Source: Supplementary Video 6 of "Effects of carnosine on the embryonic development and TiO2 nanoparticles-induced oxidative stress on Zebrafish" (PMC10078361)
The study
The authors keep zebrafish from the blastula stage in water containing the dipeptide carnosine (0.1, 1, 10 or 20 mM) or titanium dioxide nanoparticles, and follow them to 96 hours post fertilization (hpf) in an acute fish embryo toxicity test. Separate experiments examine oxidative stress.

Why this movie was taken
It belongs to a set of ten clips, at 48 and 72 hpf, of untreated controls and the four carnosine doses. This one is 1 mM carnosine at 72 hpf, with no nanoparticles. Animals were kept one per well at 26 ± 1 °C, with the solution replaced every 24 h. The view is a single panel, apparently transmitted light through a binocular microscope with a camera; no fluorescent marker or stain is mentioned for these clips, and colours appear natural. Strain, frame interval and scale are not given; many frames are repeats. The "clideo.com" text is a video-editor watermark.

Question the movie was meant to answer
What do the body form, heartbeat and any movement of an animal kept in 1 mM carnosine look like at 72 hpf?

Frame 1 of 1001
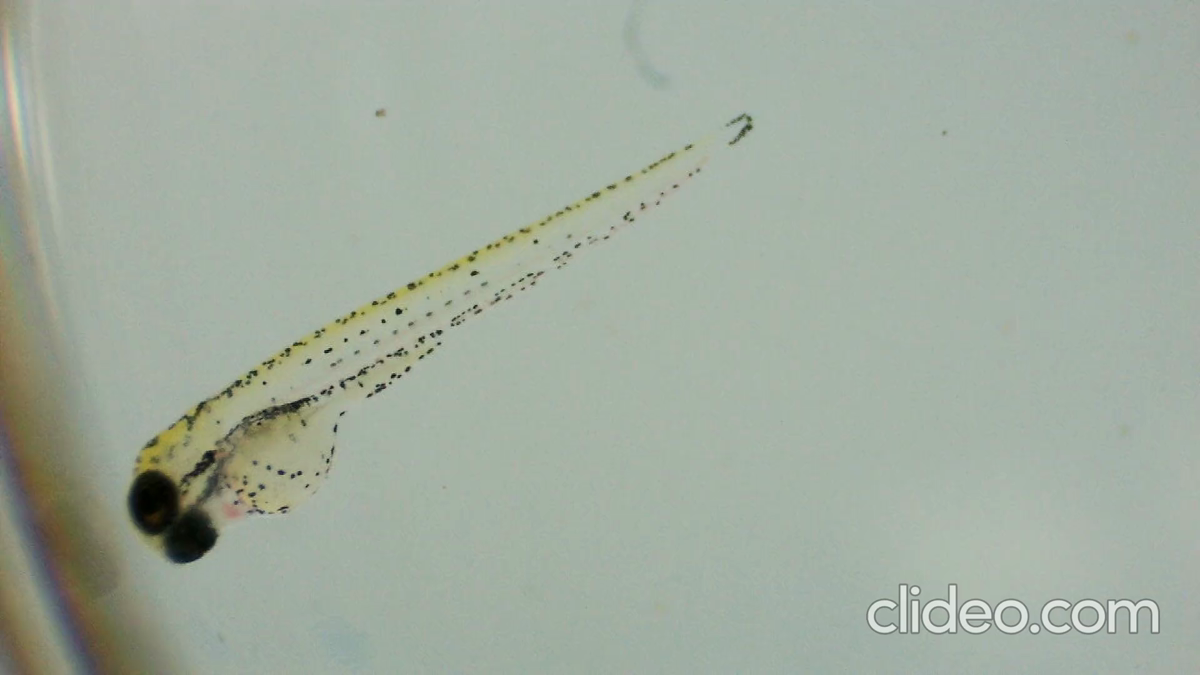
This is a free-living zebrafish larva at 72 hpf, when yolk still feeds the body and a two-chambered heart drives blood through a closed circulation. The atrium fills and then the ventricle ejects, while hindbrain and spinal circuits can already drive the trunk muscle in touch-evoked or spontaneous swimming bouts. Carnosine (β-alanyl-histidine) buffers protons, binds metals and scavenges reactive species; with no nanoparticles here, the clip asks whether 1 mM by itself leaves form, heartbeat and movement intact.

The larva is out of its chorion, and its straight axis from head to tail tip gives no sign of spinal curvature. Neural crest has supplied melanophores in dorsal, lateral and ventral rows and over the yolk, and the tint over the head and back probably comes from xanthophores. The retinal epithelium is densely melanised. A sizeable yolk sac tapering into its extension shows that reserves remain, and no inflated swim bladder is evident, which suits this age. Haemoglobin-bearing blood marks the heart between head and yolk, without obvious pericardial swelling. Both eyes show because the animal lies partly rolled, probably resting on the well floor. One frame cannot reveal beating or swimming, and any carnosine effect needs the control clip.

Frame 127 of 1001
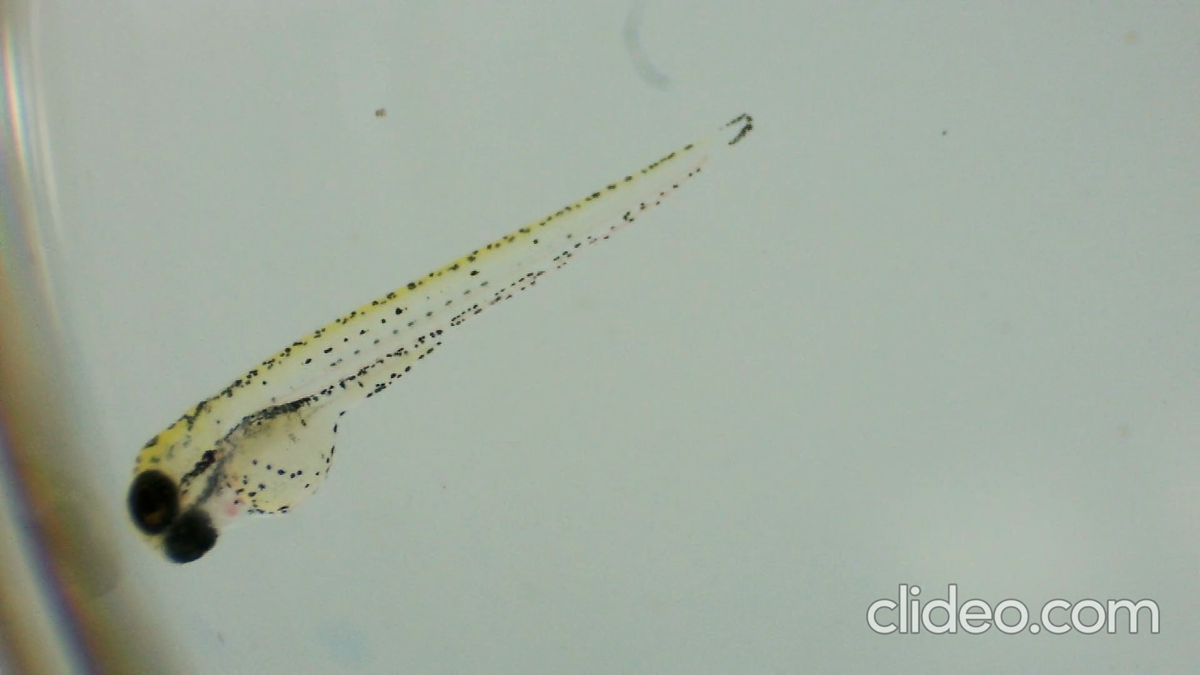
The heart beats steadily while the rest of the larva stays at rest. The haemoglobin-tinted blood between head and yolk is a broad patch at first and a tighter spot now, and followed through the interval it swells and shrinks regularly, about once every 5.3 frames, or 23 to 24 beats. The nearby eyes and yolk melanophores hold their places, so the change lies in the heart. Two neighbouring areas fill in turn, the one nearer the eyes offset from the one below it by a little over a third of a cycle. That is what an atrium and ventricle emptying one into the other would give, although which is which cannot be assigned safely in this tilted view. The frame interval is unknown, so this gives a rhythm but no beats per minute, and undersampling could hide a faster count.

The trunk muscle produces no visible bend and the tail tip stays put, so there is no swimming bout here. Larvae of this age, without an inflated swim bladder, commonly lie still between bouts, so this stillness alone does not point to a carnosine effect.

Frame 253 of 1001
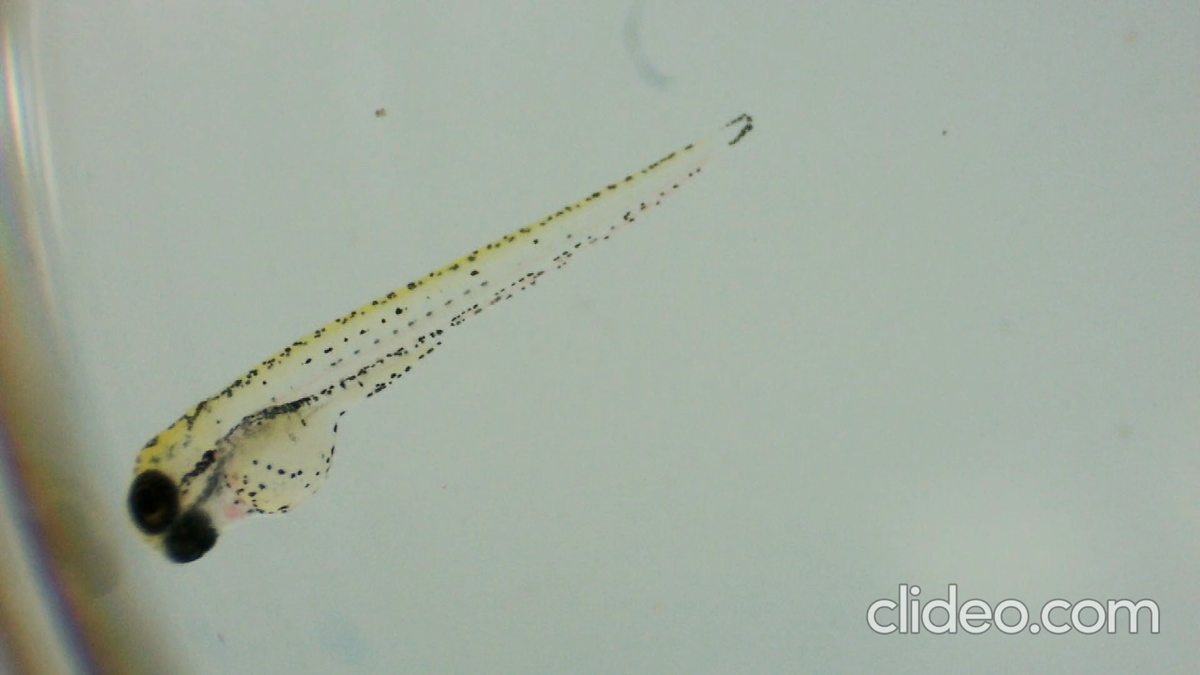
The heart keeps its rhythm while the trunk rests. Its haemoglobin-tinted area, compact before and broader toward the yolk now, again goes through 23 to 24 regular cycles, with the same period and much the same strength as before. Blood that swells and shrinks on a steady beat argues against bleeding or slow pooling, which would build up in one direction. Underneath, calcium-triggered contraction of the atrial and then ventricular muscle is probably moving the blood, because the two neighbouring areas still fill out of step by the same fraction of a cycle.

The trunk and tail stay straight and in place, so there is again no swimming bout. Faint reddish tint along the ventral tail probably marks blood in the caudal vessels. It does not visibly pulse with the heart, so flow cannot be followed there. The heart region shows no obvious swelling.

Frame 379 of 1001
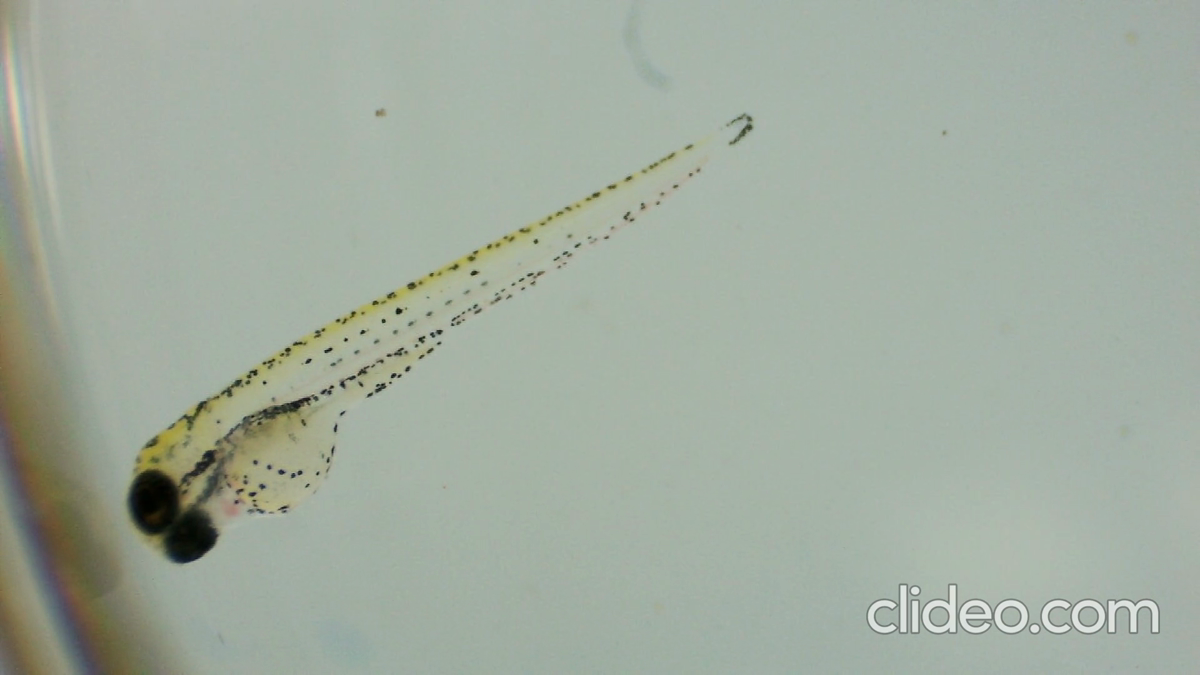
The heart continues to fill and empty on an unchanged beat in a resting larva. Its haemoglobin-tinted area is a small spot close to the yolk now, but that is only the phase caught: it has again gone through 23 to 24 even cycles with no pause or dropped beat apparent, and the two areas of the heart keep their fixed order. Other 72 hpf larvae average about 171 beats per minute at 27 °C (PMC13262856), close to three per second. If this heart runs near that, the interval lasts roughly eight seconds, a guess that depends on the unknown frame interval.

A fainter reddish tint persists at the yolk margin nearer the back. It is probably venous blood collecting in the cardinal veins before entering the atrium, although vessel walls are not resolved.

Trunk muscle again produces no bend, so the changing blood signal cannot be attributed to swimming. The yolk and heart region show no progressive swelling; whether carnosine alters heart rate remains unanswered.

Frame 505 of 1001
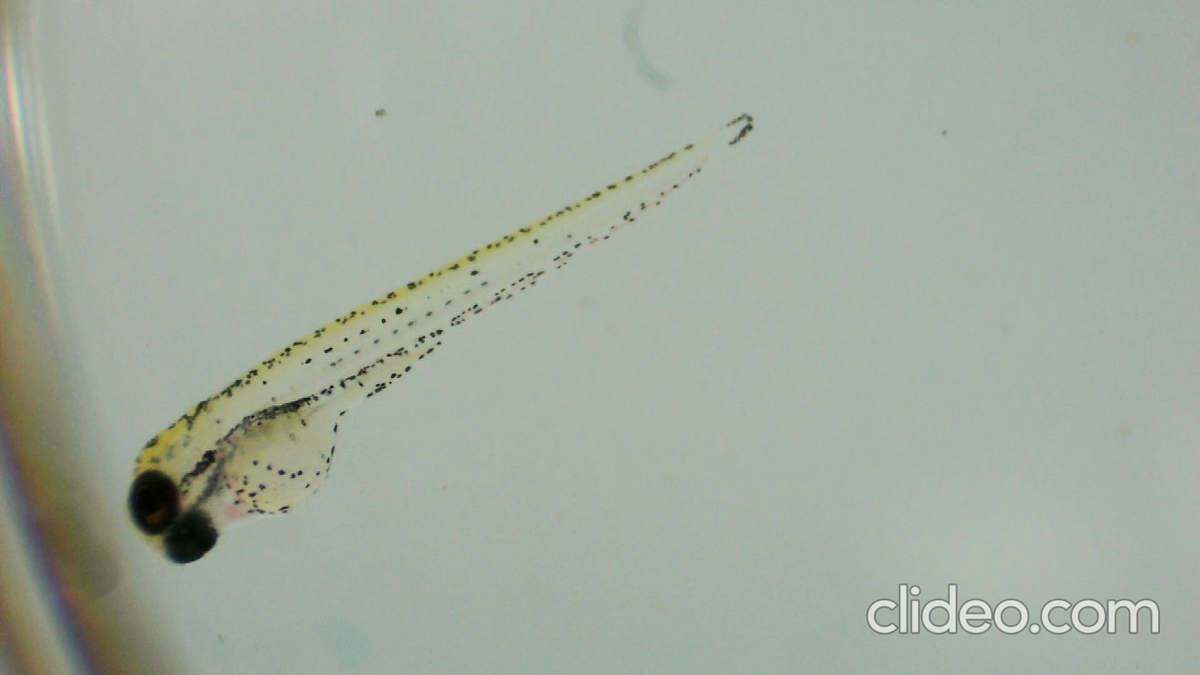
The heart is still pumping at the same pace in a larva that otherwise rests. Its haemoglobin-tinted area ends as a wider patch along the front of the yolk, after another 23 to 24 regular cycles. Since the start the heart has made about 94 beats whose spacing varies by only a fraction of a percent between intervals, so the pacemaker region is probably driving it without pauses, and nothing suggests blood gradually building up.

The trunk muscle produces no bend, and head and tail tip have not shifted measurably since the beginning. The outlines of the yolk and heart region hold steady, with no developing oedema. In young zebrafish the skin alone can take up enough oxygen until about two weeks of age (PMC4097112), so a resting larva depends little on its heart for oxygen delivery; persistent pumping therefore shows working heart muscle but does not test how much output it can sustain. The beat cannot be put into beats per minute without the frame interval, so a carnosine effect on rate stays open.

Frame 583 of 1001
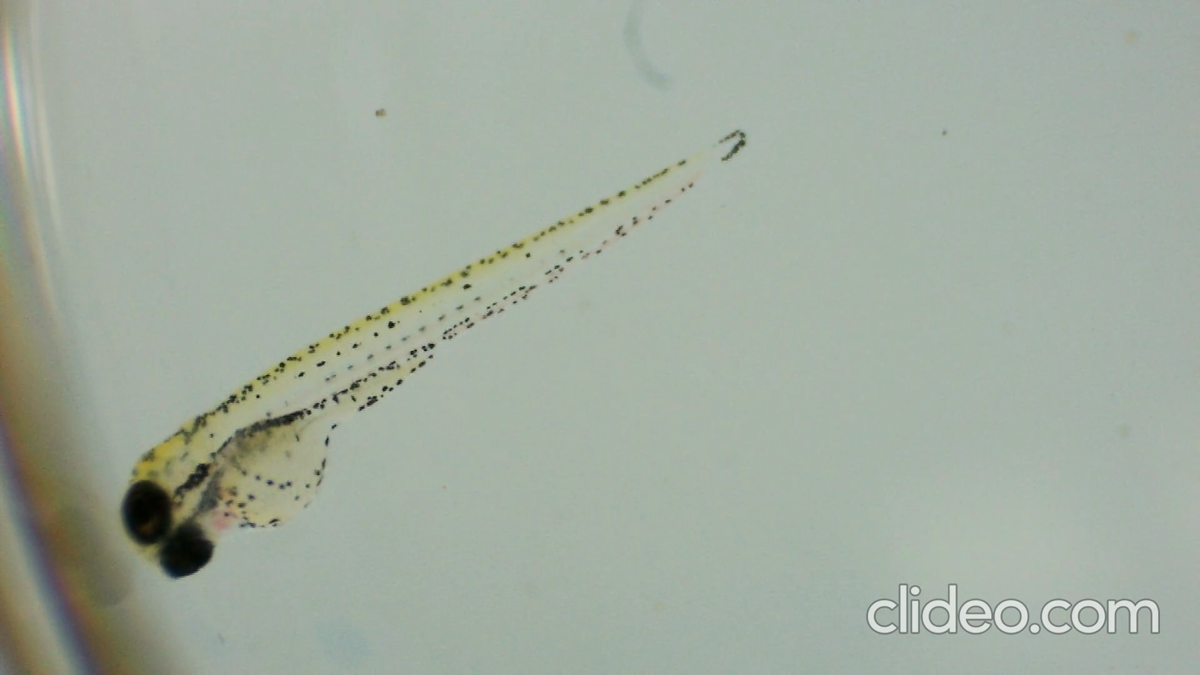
The resting larva begins to push itself forward in short pulses, rolling a little with each one. Three pulses start just after frame 505 and near frames 548 and 579, with stillness between them. In each, the body moves headward by up to about 1% of its length within six to eight frames, roughly one and a half heartbeats. At the same time the far eye parts from the near eye and the yolk melanophore row moves toward the back, which means more belly turns to the viewer. The first two rolls reverse completely and the body slides back a little; the third is caught midway now, which is why the eyes look farther apart. Marks in the well stay put, so the camera has not moved.

Repeated headward thrust with return to the same posture suits weak self-propulsion better than drift. The larva lies partly on its side, so left and right trunk bends run largely along the line of sight, and the straight outline does not exclude small swimming contractions. Pectoral fins are not resolved, and an outside jolt is less likely but possible.

The heart beats on through the pulses at the same period. No oedema develops.

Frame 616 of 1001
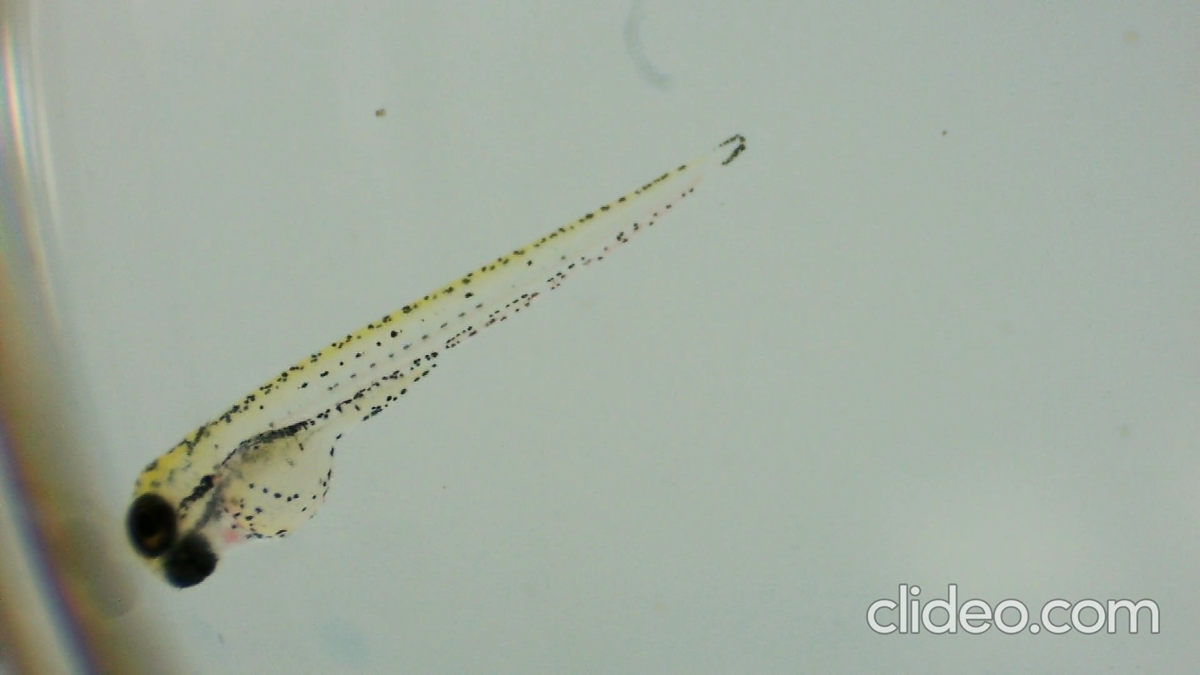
The larva settles from its third roll and then makes another push with a larger roll. By about frame 589 the eyes are back to their resting spacing and the yolk melanophores to their usual place, and the body lies still for some 20 frames. Near frame 609 it moves headward again and turns its belly further toward the viewer, the strongest roll so far, and it is already rolling back now. Over the interval the head also moves farther toward the belly side than the tail, turning the body by about half a degree, some of it simply the rolled head coming back. With its head end near the well wall, each push may be deflected along the wall, which would explain a sideways shift that grows with each pulse.

The matching form of four pulses points to a repeated motor act, probably weak trunk contractions seen almost edge-on, perhaps with unresolved fin strokes. A steady water current would not give separate pulses.

The heart makes about six more beats at its usual period, so the push does not visibly interrupt it. Yolk and heart outlines show no new swelling.

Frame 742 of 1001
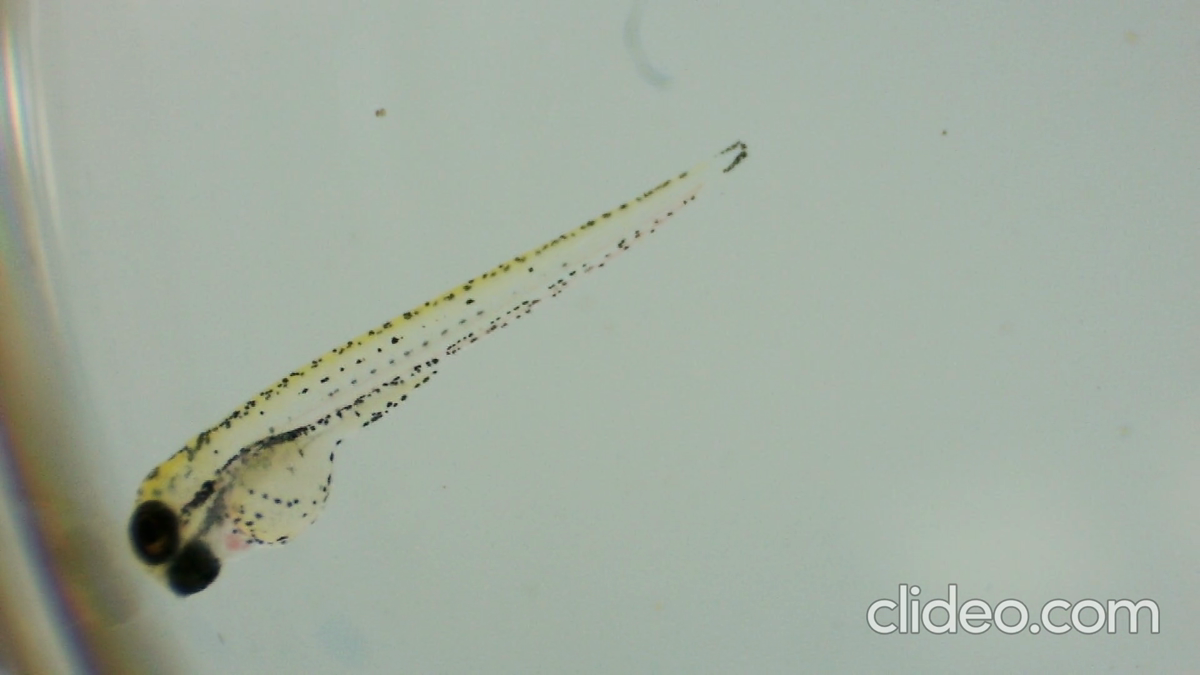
The larva rests, pushes once, rests again, and begins another push just as the interval ends. The fourth roll finishes reversing shortly after frame 616 and the animal then lies still until about frame 664. There it moves headward and rolls its belly toward the viewer, the eyes parting and the yolk melanophores shifting toward the back, and both return to rest by about frame 683. More than 50 frames of stillness follow, about ten heartbeats, before the eyes part again near frame 740. Each push carries the body slightly farther along the wall, and it does not slide back the whole way, so small pulses add up to lasting displacement.

The long, variable pauses resemble the beat-and-rest pattern of larval swimming more than slow drift, although these thrusts are far weaker than a normal bout. Muscle activity is inferred, since the bend direction lies mostly along the line of sight and fins are not resolved.

The heart beats about 23 times across the interval with its two areas still filling in turn, unchanged by the movement. The yolk and heart outlines hold steady, giving no sign of developing oedema.

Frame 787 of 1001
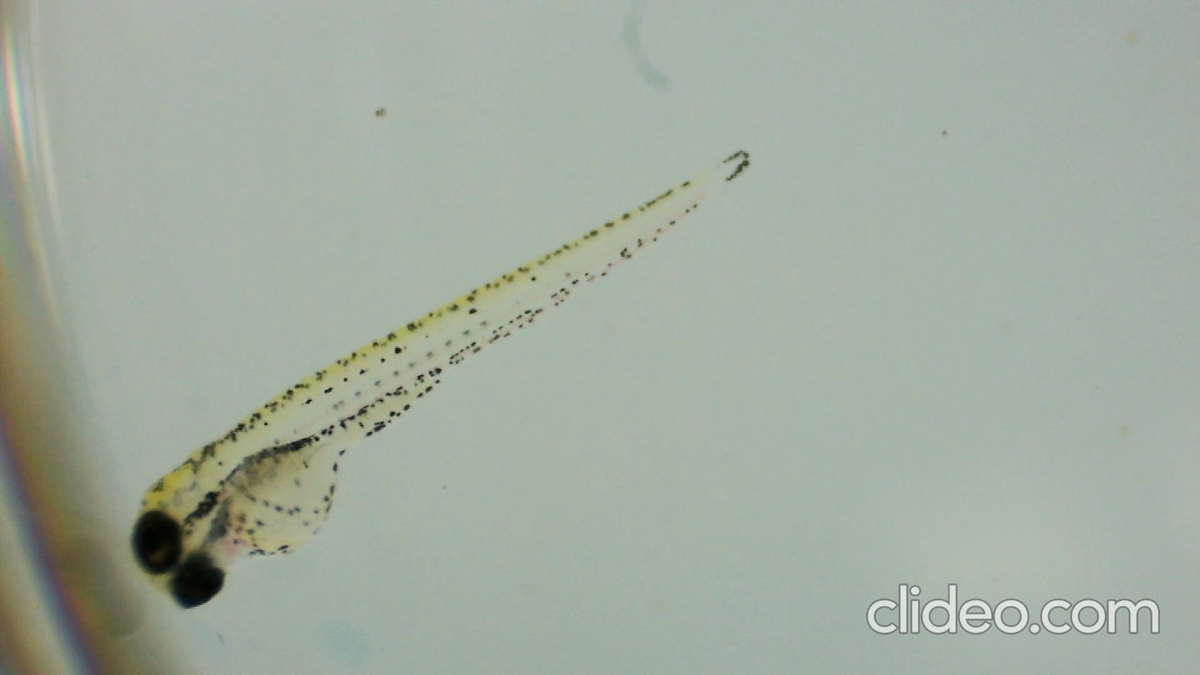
The larva completes a double push, rests, and starts another. The roll begun at the end of the last interval eases for a moment and deepens again near frame 747, as if two contractions followed closely, and then reverses by about frame 757. The body gains a little headward and slides more toward its belly side along the wall. About 25 still frames follow. Near frame 784 the next push begins abruptly: the eyes part and the yolk melanophore row moves toward the back relative to the yolk outline, so more belly faces the viewer. The dark cells are not migrating or changing pigment distribution, because the whole pattern shifts within a few frames and has returned to place after each earlier roll.

Without an inflated swim bladder to help hold posture, a larva lying on its side can tip whenever its muscles push against floor or wall, so the roll may be a by-product of the thrust. No trunk bend shows in outline, but in this posture it would lie mostly along the line of sight.

The heart makes about eight beats at its usual period. Its faint, stretched form now is one phase of a cycle. No oedema appears.

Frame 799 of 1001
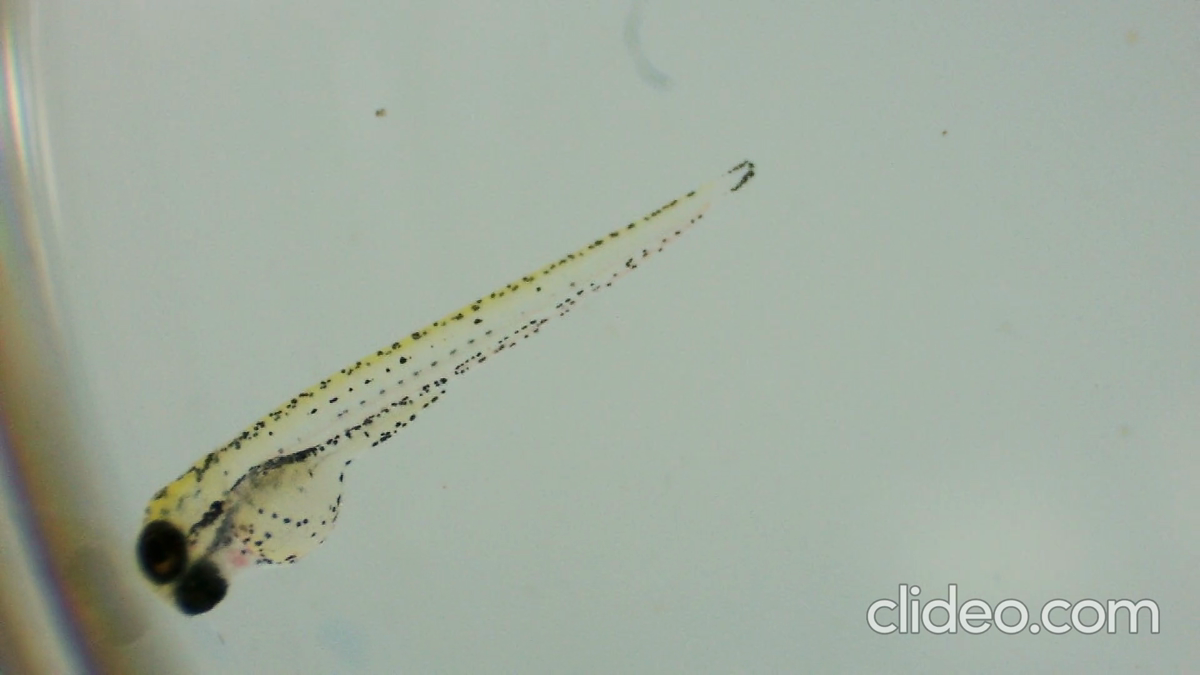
The larva makes its largest roll so far and then largely reverses it. The belly turns further toward the viewer until about frames 791 to 793, when the eyes are at their widest spacing and melanophores on the yolk beneath the dark stripe come into view. The roll then runs back, and by now the eyes are close together again and the yolk melanophore row has moved away from the back toward its resting place. Both cues agree, so this is one roll and return rather than a continuing tilt. Meanwhile the tail end moves first and the near side of the head, held up by the roll, catches up as the body settles along the wall. Marks in the well stay fixed.

The roll could end passively, as a body heavier on one side settles back when the push stops, or actively. Older larvae correct a roll with a slight trunk bend near the swim bladder, with pectoral fins contributing only partly (PMC10006170), but this larva has no evident gas-filled bladder, so passive settling is perhaps likelier.

The heart's patch tightens, stretches and tightens again, which fits about two beats at the established period. No oedema appears.

